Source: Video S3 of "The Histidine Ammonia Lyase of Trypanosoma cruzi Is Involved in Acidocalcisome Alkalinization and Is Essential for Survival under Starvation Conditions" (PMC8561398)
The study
The authors examine HAL, an enzyme that deaminates histidine to urocanate and ammonia, in the parasite that causes Chagas disease. They ask where it sits, how it interacts with polyphosphate, and whether it affects the pH of acidocalcisomes (acidic organelles storing polyphosphate and calcium).

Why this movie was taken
It tests two amino acids on live cells after an acid pulse. Epimastigotes (insect-stage form) express HAL fused to DsRed and pHluorin. Green is pHluorin, quenched at acidic pH (about 5.6 or below); red is DsRed, insensitive to pH; overlap looks yellow. Both are overlaid on grey DIC. Cells are settled on polylysine in sucrose-containing buffer; single panel, 63x objective. Additions by pipette: propionic acid (sodium propionate, 20 mM) at 30 s, L-glutamate at 1 min 30 s (concentration not given), L-histidine (16 mM, stock at about pH 9) at 3 min. Recording lasts about 5 min in 301 frames (so roughly 1 s apart; interval not stated). No printed clock. Scale bar 15 µm.

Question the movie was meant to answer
Does the green or red signal change after each addition, and if so, when and where in the cells?

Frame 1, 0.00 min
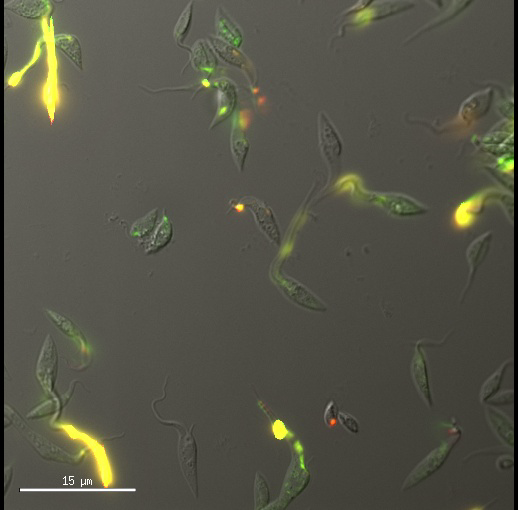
These are *Trypanosoma cruzi* epimastigotes, spindle-shaped swimmers with a single anterior flagellum, here held on polylysine. They carry HAL, which splits histidine into urocanate and ammonia, feeding histidine carbon toward glutamate. Acidocalcisomes store polyphosphate and calcium, and in other work their proton pumps keep them acidic; ammonia made in or near them could take up protons and raise their pH. The tagged HAL reads this out: pHluorin dims in acid while DsRed persists, so a fall in pHluorin alone means acidification. Undissociated propionic acid should cross membranes and release protons inside. Glutamate, not a HAL substrate, then serves as the comparison for histidine, although the alkaline histidine stock could itself raise pH.

Before any addition, much of the HAL reporter sits at a pH that leaves pHluorin fluorescent: it overlaps DsRed strongly in several elongated cell ends and in compact deposits. Other bodies show weak, diffuse or patchy pHluorin, and a few spots carry mainly DsRed, perhaps in already acidic compartments, though uneven fluorophore maturation would look similar. Some cells show almost no reporter, so expression varies widely. The brightest regions are saturated and could hide modest quenching; single acidocalcisomes cannot be identified here, so the dimmer cells should be more informative.

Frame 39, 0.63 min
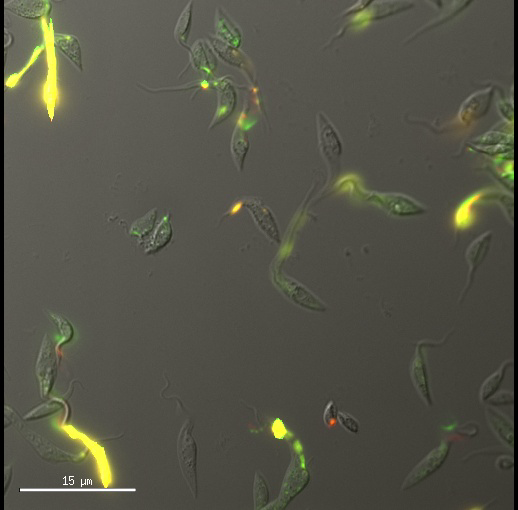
The parasites show no sign of the propionate about 8 s after its scheduled addition. In cells that stay still, pHluorin changes by about 5% or less across 0.50 min, no more than it drifts at other times: the central pair with diffuse reporter, the rounded pair with small spots, and the beaded deposits in the elongated cell near the scale bar's level all hold. Nothing jolts the cells or the field as pipetting would. In the companion recording, where propionate precedes histidine, HAL's pHluorin falls by more than 80% within about 2 s of the scheduled time. Cytosolic buffering or proton export is therefore a poor explanation here; the acid has probably not yet reached these cells.

The cells remain energised, with flagella beating and bending the anterior ends, and one loosely attached parasite swims past. Deposits carried by these flagella show pHluorin and DsRed side by side at one moment and overlapping the next, before and after the scheduled addition, because the channels were probably captured in sequence. This corrects my earlier reading: several DsRed-only spots on moving cells are not evidence of acidic compartments. The steady DsRed-dominant spot in the small paired bodies remains a candidate.

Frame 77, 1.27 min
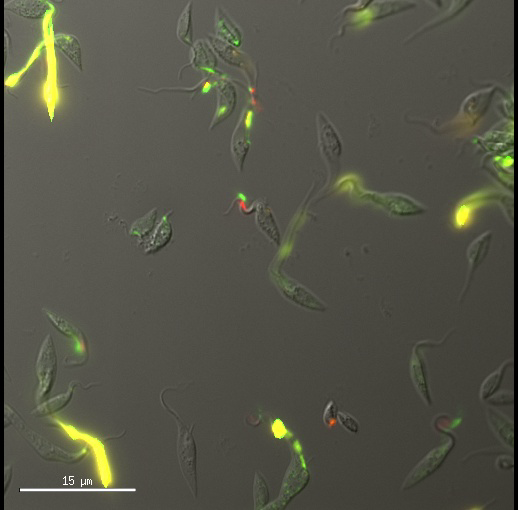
The scheduled propionate still has no visible effect after about 46 s, so these parasites have most likely not received it. In the stationary cells, pHluorin drifts down by up to about a quarter from the start while DsRed drifts down by about the same or more, with no step in either; bleaching would do this. The diffuse reporter of the central pair, the small spots in the rounded pair and the string of deposits near the cell body all remain lit. In the companion recording, propionate quenches HAL's pHluorin within about 2 s and keeps it low, so slow mixing over most of a minute or proton export that exactly offsets the load looks unlikely. Saturation hides small losses only in the brightest extensions and deposits.

The flagella keep beating at their starting vigour, so dynein still has ATP and the cytosol remains compatible with motility, which also fits cells that have taken up little acid. The abrupt pHluorin-DsRed separation in the deposit on the flagellated cell beside the central pair follows a sharp bend of that flagellum, so it reflects motion rather than pH.

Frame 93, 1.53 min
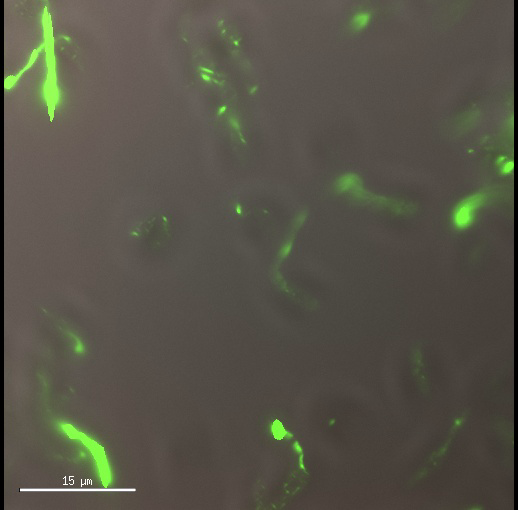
The parasites are disturbed here for the first time in the recording, about 2 s after glutamate's scheduled addition, but the HAL reporter has not yet responded. pHluorin stays lit in the same saturated cell ends, the diffuse central pair and the beaded deposits. DsRed disappears from all cells at once, together with cell outlines, while background haze rises. A pH-insensitive protein should not vanish this way, so pipetting light or a disturbed capture probably swamped those channels; the switch from overlap to pHluorin alone is not alkalinisation.

No such jolt marked the scheduled propionate time. Whatever reaches the cells now could therefore be glutamate as planned, or the propionate delivered late.

With DsRed masked, pHluorin stands out as small puncta along several cell bodies, possibly HAL on or near acidocalcisomes, though no organelle marker confirms it. The small paired bodies also carry a pHluorin spot, so their DsRed-dominant compartment is not acid enough to quench pHluorin fully. Flagella were still beating just before the disturbance.

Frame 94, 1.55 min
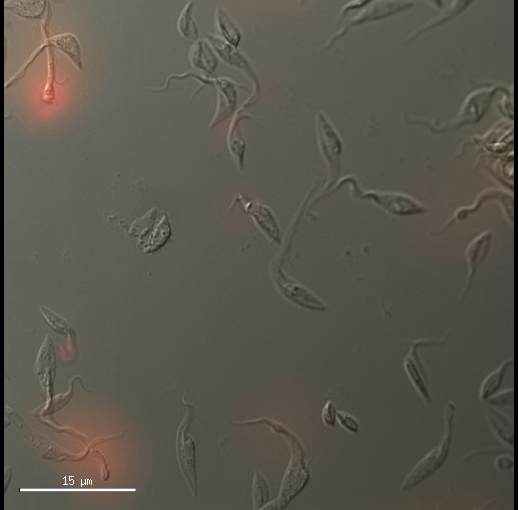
The HAL reporter loses nearly all its pHluorin within about a second, roughly 3 s after glutamate's scheduled time, and acid quenching is probably the main cause. Saturated deposits, diffuse reporter and small puncta vanish together, as they do within 1 to 2 s of propionate in the companion recording, so a shared, fast entry of acid can act on unlike cells at once. DsRed, which pH should not affect, has changed from sharp structures to broad halos while cell outlines are crisp, so pipetting also disturbed focus between channel captures and exaggerates the loss. Blur spreads light rather than removing it, and little pHluorin haze surrounds the cells, so focus alone does not explain the fall. Whether the acid is late propionate or comes with glutamate cannot be told from this moment.

The outlines show that much of the brightest HAL reporter lay along narrow anterior extensions and flagella, including those where clustered cells touch, rather than in the wider cell bodies. Cells keep their slender shape, with no sign of swelling or lysis.

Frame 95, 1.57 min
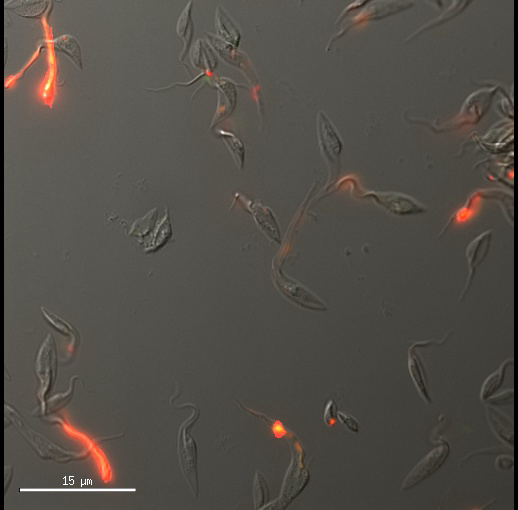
The HAL reporter is truly acidified in nearly all labelled cells. DsRed is sharp again and near its earlier level, about 4 s after glutamate's scheduled time, yet pHluorin is only about 13-33% of its value 3 s before in the stationary structures, including the left-hand anterior extensions, the central pair and the string of deposits. The small paired bodies, already DsRed-dominant, lose proportionally less.

The speed suggests acid crossing membranes from outside rather than slow glutamate metabolism. Its speed and depth match the response to propionate in the companion recording, and no response or jolt marked propionate's scheduled time, so the propionate was probably delivered about a minute late. An acidic glutamate solution or proton-coupled glutamate uptake remains possible, because the movie has no marker of which pipette was used. Residual pHluorin persists in the core of the compact deposit and beads of the flagellated cell near the small pair, either less acidified or simply starting brighter. Flagella have changed their bends, so motility continues for now.

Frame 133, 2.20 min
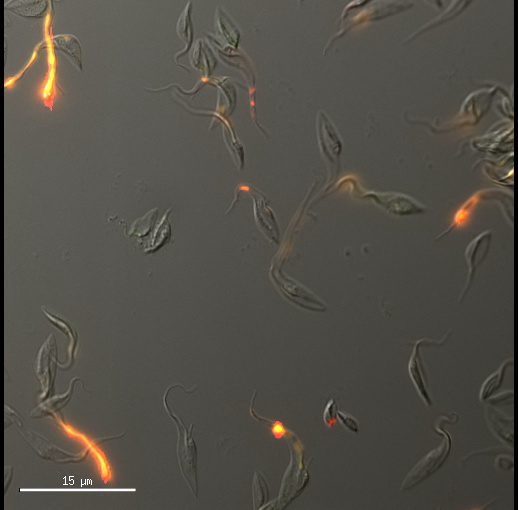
The HAL reporter recovers only slightly from acid, with no histidine yet added. pHluorin rises quickly over the first 6 to 8 s, then slowly for about 30 s, while DsRed stays sharp and level; in most bright structures it regains about 12-24% of what it lost. The fast rebound also follows propionate in the companion recording, so it is probably mixing and the cell's first buffering, and the slower rise probably proton export. Ammonia from glutamate breakdown could contribute without HAL if glutamate is already present.

Recovery is uneven: DsRed still dominates short segments of flagella in the upper cluster and beside the central pair, although these now lie still, so motion no longer explains it.

Motility fails with the acid. From about 1.7 min movement in the upper cluster falls to roughly a third, and in the flagellated cell beside the central pair to about a fifth, of that before acidification. The left-hand curved cell stops by 1.8 min and bends again from about 2.1 min. Acid probably slows dynein: in quail sperm, lactic acid stops beating below about pH 6 by inhibiting dynein ATPase while ATP is preserved (PMC4664960). Adhesion could hold some flagella, but not so many at once.

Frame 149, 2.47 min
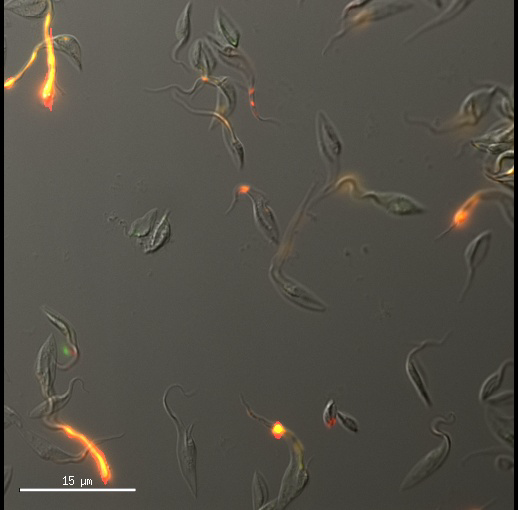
The HAL reporter remains largely quenched, with pHluorin in the brightest structures at about 25-40% of its level before acidification and nearly steady over the last few seconds. Proton export and buffering have probably come close to balancing the remaining acid load, which is a useful baseline for histidine. The persistence, with DsRed sharp, argues against a passing focus fault. DsRed still dominates segments of the upper cluster's flagellum and the spot in the small paired bodies, which suggests persistent local acidity.

Movement returns suddenly. Flagella in the upper cluster, almost still for about 40 s, shift from 2.43 min together with others, as the background light also wavers, so a pipette or local flow has probably disturbed the field. The left-hand curved cell had begun bending on its own about 20 s earlier, so dynein retains ATP and can work as pH partly recovers. The earlier pause in so many cells still fits acid inhibition better than adhesion. The pHluorin spot that suddenly separates from DsRed beside the left-hand cell's bend reflects movement between captures, not local alkalinisation.

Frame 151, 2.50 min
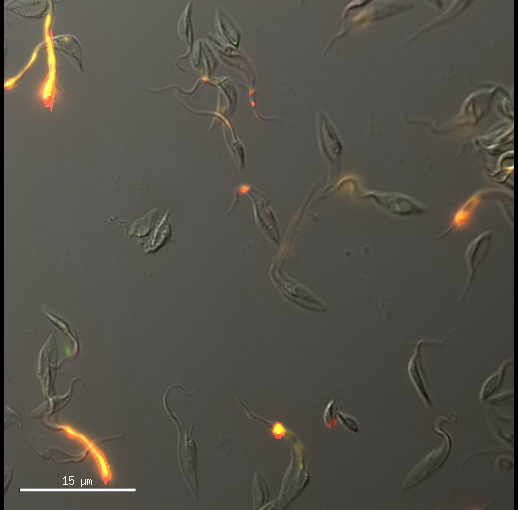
The HAL reporter starts to lose acid again, with histidine still about 30 s from its scheduled addition. Within 2 s pHluorin rises by about 10-25% in the left-hand anterior extensions, the compact deposit, the central pair's looped flagellum and the bright cell near the crowded right-hand group, while DsRed changes by only about 3%. The background brightens briefly at 2.48 min, and flagella shift in several cells at once, as at the disturbance near 1.53 min. A second solution has therefore probably reached the cells. If the propionate came late, this would be the glutamate, about a minute behind its stated time; a focus change alone should have altered DsRed too.

DsRed still dominates the upper cluster's flagellar segments and the small paired bodies. Flagella move in the left-hand curved cell, the upper cluster and the crowded group, partly perhaps through flow. In the left-hand cell, the pHluorin spot rejoins DsRed and then separates again within about 2 s, which supports movement between captures rather than local alkalinisation.

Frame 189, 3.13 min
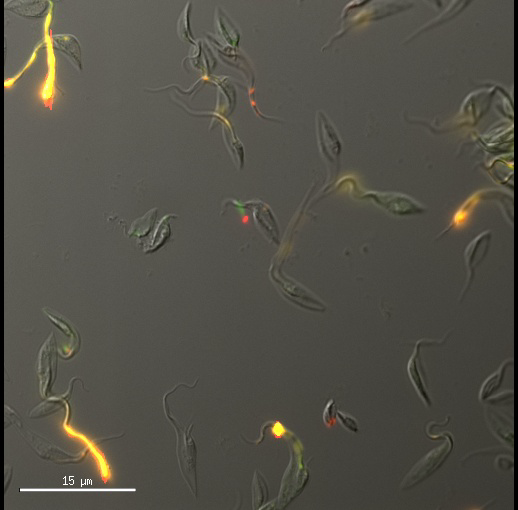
The HAL reporter loses some acid in many cells at once, then slips back. From 2.50 to 2.62 min pHluorin rises by about half in the anterior extensions, the compact deposit, the string of deposits, the bright cell beside the right-hand group and the central pair's looped flagellum, with DsRed nearly level. It still remains below its level before the acid, and by 3.13 min it has sunk again by roughly 8-15%, so the change is partial and not held.

The rise follows the disturbance at 2.48 min, so it probably marks a solution reaching the cells, most likely the glutamate, late by about a minute. A near-neutral solution that dilutes the external acid would act this fast; glutamate metabolism is less likely in a few seconds. By 3.13 min, about 8 s after scheduled histidine, pHluorin is still sinking, so no HAL-derived ammonia response is evident yet.

Movement recovers unevenly. The flagellated cell beside the central pair beats vigorously again, which separates pHluorin and DsRed through motion rather than pH, while the upper cluster falls nearly still once more and DsRed still dominates its flagellar segments and the small paired bodies. The acid load has therefore probably not been cleared.

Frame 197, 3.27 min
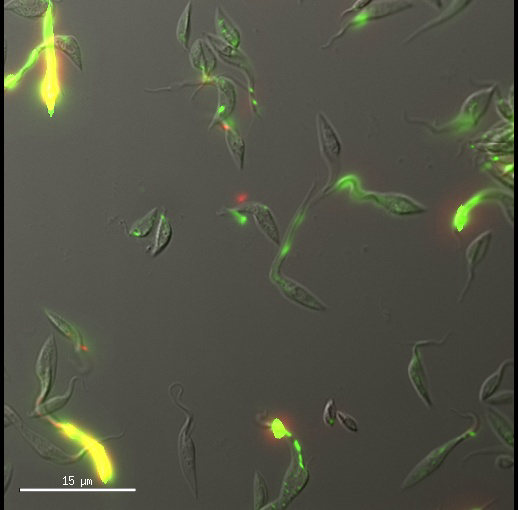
The HAL reporter brightens sharply in pHluorin in nearly all expressing cells about 15 s after scheduled histidine, after sinking slowly until 3.23 min. At 3.25 min the anterior extensions, central pair and compact deposit gain pHluorin while DsRed remains sharp in many places. By 3.27 min the central pair and the string of deposits have regained or passed their level before the acid, which supports loss of protons from compartments that had stayed acidic. pHluorin also marks puncta in several cell bodies, possibly acidocalcisomes, but DsRed has blurred into halos, so part of this last gain may be a focus change. The small paired bodies respond less.

A rise within 1 to 2 s across many cells probably reflects the alkaline stock drawing propionic acid out; HAL may add to it. In the companion recordings, histidine without glutamate gives the same fast rise and NH4Cl also reverses the quenching, so glutamate is not needed, but neither separates HAL from a simple alkaline shift.

Motility returns at the same time. The upper cluster, nearly still since 2.55 min, stirs from 3.20 min and beats hard by 3.25 min, and the rounded pair shifts abruptly, suggesting histidine arrived then. Relief of acid inhibition of dynein would explain beating that continues after the jolt.

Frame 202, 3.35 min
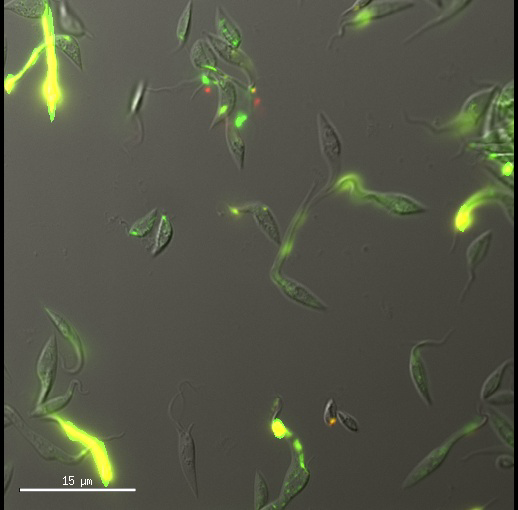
The HAL reporter keeps its raised pHluorin signal about 20 s after scheduled histidine and goes on climbing. DsRed becomes sharp again at 3.28 min and then stays level, yet from 3.28 to 3.35 min pHluorin gains a further 6-16% in the central pair, the string of deposits and the rounded pair, none of which is broadly saturated. This makes real alkalinisation more likely than focus, though the blurred DsRed at 3.27 min exaggerated pHluorin dominance. The fast step has thus given way to a slower rise. Ammonia made by HAL would produce such a rise, but so would gradual loss of the remaining propionic acid as the alkaline stock mixes.

The small paired bodies lag: their spot is still DsRed-rich but its pHluorin nearly doubles in these 4 s, so it is acidic and recovering rather than poor in working pHluorin. Fine pHluorin puncta persist in some cell bodies, including the compact-deposit cell.

Flagella beat strongly in the upper cluster and several other cells, separating the two signals through motion. A parasite too far out of focus to judge its reporter arrives beside the cluster, swimming or carried by flow.

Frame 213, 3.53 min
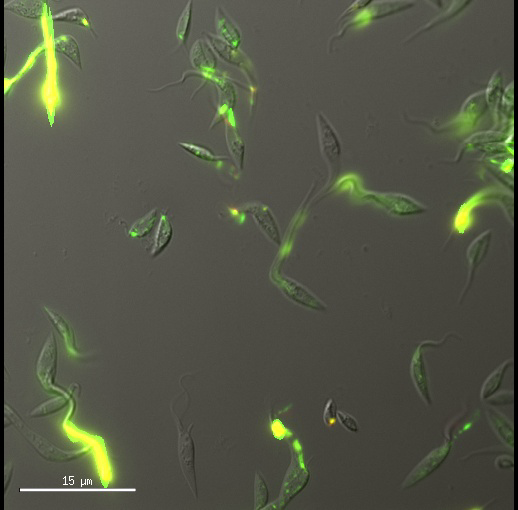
The HAL reporter continues its slow rise through about 32 s after scheduled histidine. Between 3.35 and 3.53 min pHluorin gains roughly another 9-13% in the stationary cells, namely the diffuse signal of the central pair, the spots in the rounded pair and the string of deposits, while DsRed stays level. These compartments have not re-acidified and are now richer in pHluorin than at the start of the recording. A fast step followed by a slower climb fits alkaline stock acting first and a further proton loss after it; HAL-made ammonia could drive the second part, but this movie cannot separate it from slow washout of propionic acid.

The small paired bodies no longer stand apart. Their spot changes from DsRed-rich to full overlap, its pHluorin now more than three times the level before the acid with DsRed nearly unchanged, so that compartment was acidic at the start and has been alkalinised over about 10 s, more slowly than its neighbours.

The parasite arriving beside the upper cluster swims flagellum-first, then slows next to the cluster's lowest cell, possibly by adhering. As it comes into focus it reveals pHluorin puncta and faint DsRed toward its flagellum. Continued beating there and in the lower-right cell shows that dynein still has ATP, and it explains the shifting separation of pHluorin and DsRed.

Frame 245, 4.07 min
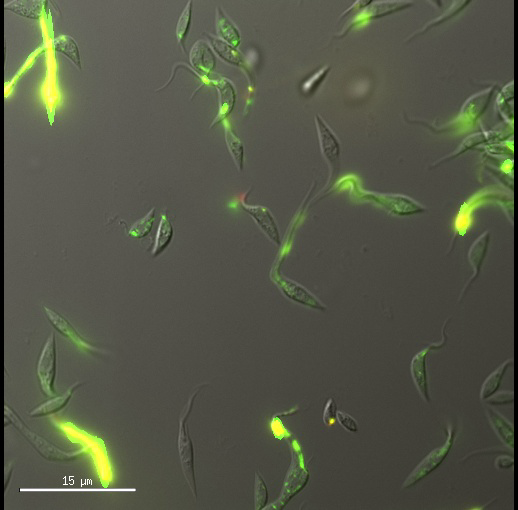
The HAL reporter keeps its raised pHluorin signal a little over a minute after scheduled histidine, so the alkaline shift lasts and the acid load does not return. The slow rise is easing: the central pair, the rounded pair and the string of deposits gain only about 5-7% from 3.53 to 4.00 min, with DsRed level. The compartments are probably approaching a new proton balance, with any continuing supply of HAL-made ammonia small or offset. The spot in the small paired bodies now shows pHluorin and DsRed together.

The main change is in attachment. The parasite beside the upper cluster and the small flagellated cell at the left-hand anterior extension both beat in place until about 4.02 min and both are gone by 4.05 min, so the adhesion I suggested was brief at best. Tilted and out-of-focus bodies appear near the cluster at the same time, either these cells lifting off or others drifting through. Losing two separate cells within about 2 s points to local flow rather than flagellar force alone.

Dynein-driven beating continues: in the flagellated cell beside the central pair, pHluorin and DsRed overlap at 3.98 min and separate at 4.07 min as the flagellum bends, which reflects motion rather than pH.

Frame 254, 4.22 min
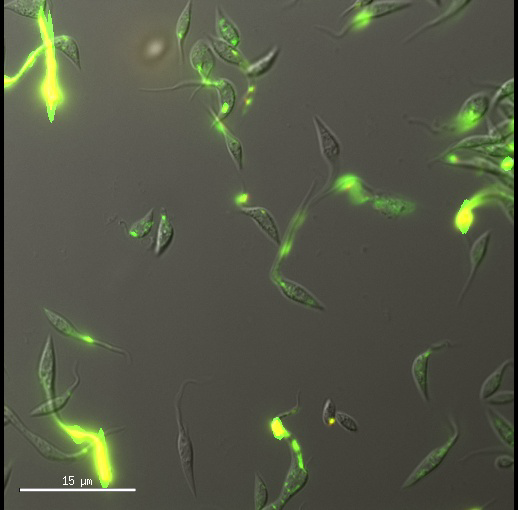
The central pair's looped cell ruptures at 4.22 min, about 73 s after scheduled histidine. In about a second its smooth body breaks into a cluster of granules and its looped flagellum collapses into a rounded, pHluorin-bright mass, while diffuse pHluorin still lingers around the granules; it has lost its membrane's integrity, not re-acidified. The diffusely labelled cell at the edge of the crowded group also changes shape in the same second. Stress from the alkaline shift, osmotic load or light could be responsible.

Stationary intact cells, the rounded pair, the string of deposits and the central pair's lower cell, hold their raised pHluorin or gain a little. The small paired bodies show pHluorin and DsRed together. One cell near the left edge gains a bright pHluorin spot at its flagellar base by 4.10 min, but its blurred anterior becomes sharp at the same time, so this is settling into focus rather than a pH change.

The tilted parasite flattens while moving into the upper cluster, reaching it by 4.20 min. A higher, out-of-focus body moves faster the same way, which favours flow over flagellar force as the carrier. Another parasite, with a pHluorin spot near its tip, joins the crowded group.

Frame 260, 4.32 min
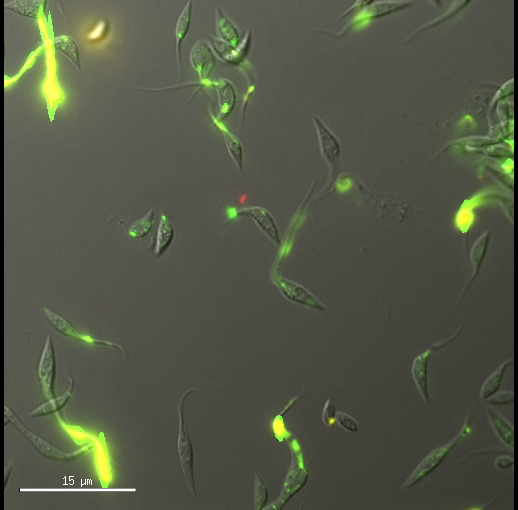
Two parasites lyse within about a second of each other: the central pair's looped cell, which broke up at 4.22 min, and the diffusely labelled cell at the edge of the crowded group, which follows at 4.23 min. Both have lost their smooth outlines, leaving clumps of granules.

Their diffuse pHluorin vanishes as the outlines break down, without DsRed being left behind. This fits soluble HAL escaping through a ruptured membrane better than acid quenching. The granules may include acidocalcisomes, yet they keep little of either signal, so most HAL in these cells was probably soluble. A compact remnant toward each flagellum keeps pHluorin, then dims over about 5 s, probably through slower leakage.

Alkaline stress is a leading explanation: in the companion recording with NH4Cl as the first addition, most cells burst into similar granules within about 10-15 s. It cannot be the alkaline histidine alone, because cells given propionate then histidine in another companion recording stay intact to its end. Osmotic load from the combined additions or light damage could contribute. Neighbours stay intact with their raised pHluorin, and flagella still beat, so the failure is local. In the flagellated cell beside the central pair, pHluorin and DsRed separate through motion.

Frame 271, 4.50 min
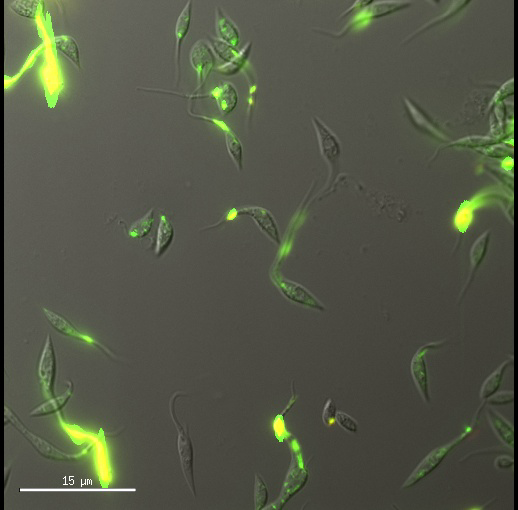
The two ruptured parasites lose their last visible HAL reporter. Beside the central pair, the pHluorin remnant is a hollow round body at 4.32 min, collapses by 4.38 min and is essentially gone by 4.40 min, leaving a thin, curled strand, probably flagellar or membrane debris, next to the granules. No DsRed stays behind, so loss of the protein itself, rather than acid quenching, still fits best. The rounded shape suggests a membrane bleb that briefly held soluble HAL, then burst. The remnant near the crowded group disappears by about 4.38 min.

In intact cells, the raised pHluorin holds about 90 s after scheduled histidine and still creeps up, by about 5-10% since 4.32 min in the rounded pair, the string of deposits and the central pair's lower cell. In the flagellated cell beside the central pair, pHluorin and DsRed rejoin at 4.38 min and stay overlapped as its flagellum moves more gently, which confirms that motion had separated them.

The upper cluster's middle cell shortens and looks rounder from 4.43 min, either by tilting or as early stress, while its lower neighbour's flagellum swings out. Rupture has not visibly spread.

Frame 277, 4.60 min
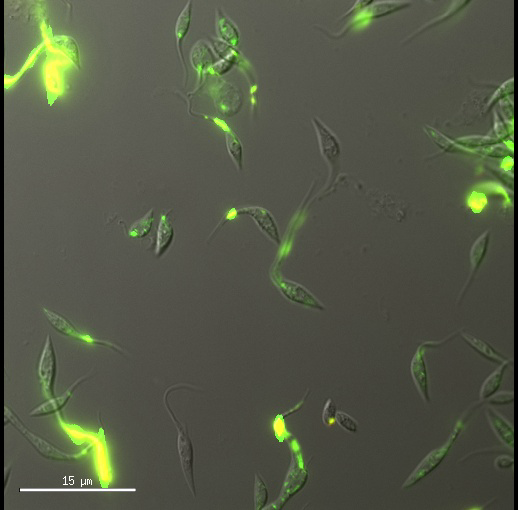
Rupture is now spreading: two more parasites lose their integrity in about 6 s. The cell above the upper-left anterior extensions turns from a smooth body into loose granules by 4.53 min, while its saturated extension becomes shorter and broader. The upper cluster's middle cell stays compact through 4.58 min, then within about a second becomes a larger, pale sphere. Its pHluorin and DsRed spots collapse into weak, diffuse pHluorin, which again fits HAL spilling out rather than acid quenching. Its earlier rounding was therefore probably early stress, not tilting.

The sudden enlargement favours osmotic swelling, perhaps because the alkaline shift disturbs ion balance, or because weak acid and added amino acids have drawn in water, though light damage remains possible. The bright cell below the right-hand group may be next: from 4.55 min its reporter-filled anterior rounds into a knob and is drawn back, by swelling or a sharp bend.

Stationary intact cells hold their raised pHluorin level, with no sudden new rise, and several flagella still beat.

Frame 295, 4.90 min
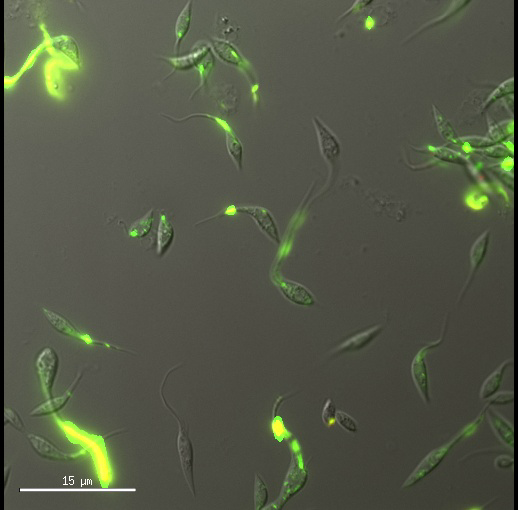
Rupture continues to spread. The labelled parasite at the upper edge is intact at 4.80 min, but by 4.85 min only scattered granules and a compact pHluorin-bright remnant are left. The upper cluster's top cell follows by 4.90 min, losing its reporter and leaving a few vesicles.

Other cells probably swell first: the tapered posterior ends of the central pair's lower cell and of the cell above the lower-left bright extension shorten and round by 4.90 min. This strengthens the case for osmotic stress, perhaps brought on by the alkaline shift, though light damage remains possible. The knob below the right-hand group hollows from about 4.75 min, and the upper-left extension pales, which favours swelling or blebbing over the sharp bend I also offered, with HAL leaking or spreading out.

Surviving cells keep pHluorin near its highest level, with little further change since 4.60 min. The spot in the small paired bodies is now richer in pHluorin than in DsRed, the reverse of its state at the start, so that compartment has not re-acidified. A cell leaves the lower-right group, probably swimming, and flagella still beat, so damage remains cell by cell.

